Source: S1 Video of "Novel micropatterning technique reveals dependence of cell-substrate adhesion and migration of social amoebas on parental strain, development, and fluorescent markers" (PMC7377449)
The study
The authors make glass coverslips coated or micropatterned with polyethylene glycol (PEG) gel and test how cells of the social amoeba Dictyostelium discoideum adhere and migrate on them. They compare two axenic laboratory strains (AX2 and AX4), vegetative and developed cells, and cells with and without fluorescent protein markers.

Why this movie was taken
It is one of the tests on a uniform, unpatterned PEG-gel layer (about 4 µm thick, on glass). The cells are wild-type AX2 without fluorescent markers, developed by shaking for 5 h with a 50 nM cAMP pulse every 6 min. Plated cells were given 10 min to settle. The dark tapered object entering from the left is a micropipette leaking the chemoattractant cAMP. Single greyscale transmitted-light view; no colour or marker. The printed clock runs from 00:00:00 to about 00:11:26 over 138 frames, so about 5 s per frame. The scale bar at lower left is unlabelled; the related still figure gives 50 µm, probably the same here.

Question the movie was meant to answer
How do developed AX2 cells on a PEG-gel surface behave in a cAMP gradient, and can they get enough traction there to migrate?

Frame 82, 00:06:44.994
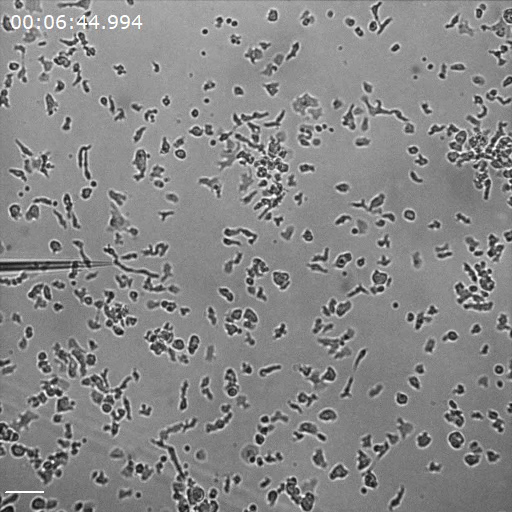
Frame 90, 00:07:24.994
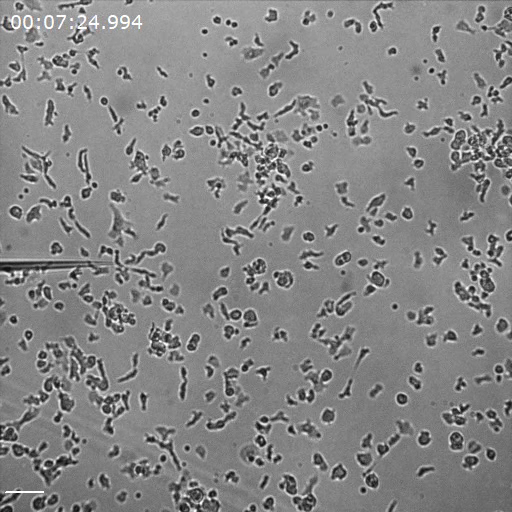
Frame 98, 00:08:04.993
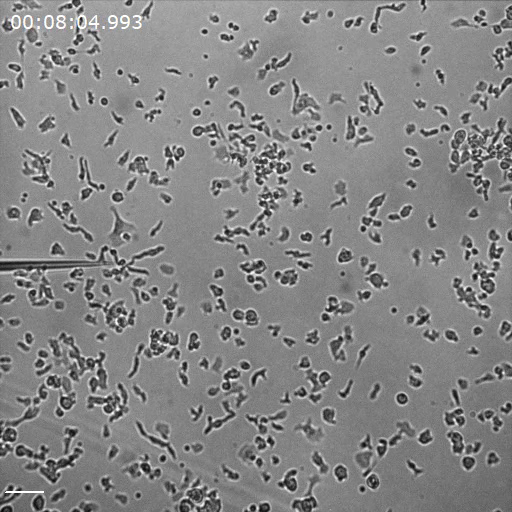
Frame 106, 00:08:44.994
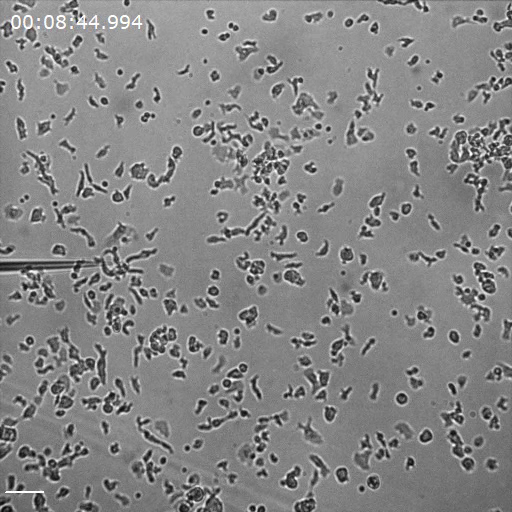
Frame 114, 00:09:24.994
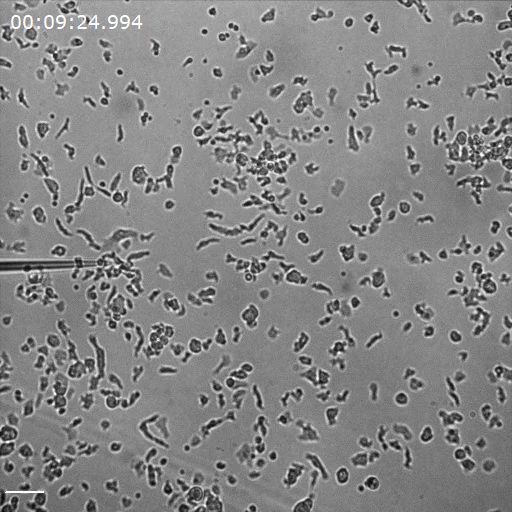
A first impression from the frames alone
The tip aggregate may be held by the glass pipette rather than by the PEG gel. Frames: elongated cells cross the shaft line from about 06:10 to 07:10, an arm lies across the shaft at 08:25-08:45, and dark bodies line the shaft near the tip late on. The cells ring and then cover the tip. Inference: uncoated glass would be the stickiest surface in the field, so cells could be climbing on it. That would explain the curling back, the ring and the tight retention without gradient sensing at the source. It does not explain the directed approach from a distance.

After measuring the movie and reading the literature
Pipette cluster not rigidly held by the glass
In one movie, amoebae cross and cluster around a glass pipette leaking chemoattractant, but that one cluster does not follow the pipette's small movements and does not favour the glass, so nothing shows that the glass holds it.

The decisive tests could not be run: there is no z-stack, no pipette lift, no coated or buffer-filled pipette, and no second AX2 pipette movie. What follows concerns one cluster in one movie.

The first reader suggested that amoebae gathering at the pipette cling to bare glass and not to the PEG gel. The raw sightings are mostly right. From about frame 76 an elongated cell crosses the shaft, an arm lies over it around frames 98-108, bodies line it late, and the tip becomes surrounded. Cell area near the tip plateaus by frame 113.

The interpretation is not supported. First, the cells do not favour glass. Around the tip the shaft is 76% covered and the rest of the circle 78%; glass is ahead in 13 of 28 frames and ranks 4th lowest of 24 radial strips. The available glass is thus mostly covered, as expected from crowding as well as from adhesion. Second, persistence on the near shaft is within the range of random gel strips, one cell crossed and left in roughly 70 s, and bodies overlapped the shaft from frame 1.

Third, the pipette wobbles vertically while the field hardly does, a small natural version of the proposed shift test. The shaft follows the wobble with slope 1.05; the cluster follows it with slope 0.04 (95% CI -0.32 to 0.55) over 42 frame steps. An artificially glued copy gives about 1.2. A tile version gives 0.10, matched or exceeded by 23 of 69 control blocks. Against my reading, 7 of 8 single tiles leaned positive, most unable to exclude 1, and an earlier sub-patch estimate was 0.34±0.18. Rigid holding of the whole cluster is excluded; soft holding of some cells is not.

In S2, floating AX4 cells drift past the shaft and do not collect at the tip. This is weak evidence, as they may never touch the pipette.

The premise has some basis: AX2 work of adhesion is about five-fold higher on glass and coverage is 59% against 41%, though maximum force does not differ significantly, and adhesion measured on glass falls about ten-fold in early development.

The best explanation is the source paper's own, shown in its Fig 2A: directed migration on gel to a cAMP source. Crowding and cell-cell contact at the outlet are inferred. What remains is a sensible caution about uncoated pipettes, not a finding.

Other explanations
(1) Glass holds the whole cluster rigidly: about 4%. For: work of adhesion of developed AX2 is higher on glass than PEG (1.72e-15 vs 3.6e-16 J, p<0.001), median Fmax is about three-fold higher though not significantly (1.6e-9 vs 5e-10 N, p=0.48), and coverage leans to glass (59 vs 41%). Against: no co-motion, no excess cover or dwell on glass.
(2) Some cells touch, climb or are softly held by glass while most are on gel: about 35% as a minor addition, compatible with the main explanation. For: most available glass is covered; one trace lies on the shaft for about 60 or more frames; single-tile slopes leaning positive. Against: gel cells stay as long at y=245 and y=290; tile block no different from 69 control blocks; part of the early body below the shaft has slope 0.24 (-0.42 to 0.86), which excludes rigid 1 but is otherwise uninformative.
(3) Cell-cell adhesion holds the cluster together: likely a contributor, untested.
(4) Passive flow or mechanical trapping: about 3%. In S2 the floating cells drift (cumulative 25 px) without collecting at the tip.

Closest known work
Nearest: PMC7377449 (opened; source): same movie, same tip cluster in Fig 2A, glass and PEG adhesion values; does not consider the pipette as a substrate. PMC3432024 (opened in passages): Dictyostelium gets traction on untreated glass, and detaches at almost identical rates from glass, BSA-glass, Sylon-glass and polystyrene; no pipette, no PEG match. PMC4172474 (opened in passages): adhesion, measured on glass, falls about 10-fold in the first 6 h of development; no pipette match. PMC3211496 (title and abstract only): surface properties of glass micropipettes. Seven searches showed no paper on Dictyostelium held by a chemotaxis pipette. What is left as new: only an unproven caution that pipette glass might hold a few cells.

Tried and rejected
S2 shaft occupancy after about frame 90: mask inflated by the drifting shaft halo (>1,000 px components). S2 as evidence that cells pass freely: weakened, because one cell and one doublet overlapped the shaft and the cell sat near its upper edge in frames 63-87 moving vertically with the field (-5 vs -5.6 px), so it was carried along with no sign of capture, while the field measure cannot tell whether contact occurred. x~76 lower patch (observed -1.00±0.41): no power, glued copy 0.18±0.47; 'teeth' patch 0.27±0.38: too noisy. Early arm: slope -0.53 (-0.96 to 0.05), a negative lean with no physical reading, showing how noisy the measure is. Single tiles: replaced by a block with controls. Shaft centroid: contaminated by cells after frame 70. Far shaft has low occupancy (0.09) and low persistence, counting against glass retention there, but dark glass hides cells. Horizontal pipette motion: not measurable.

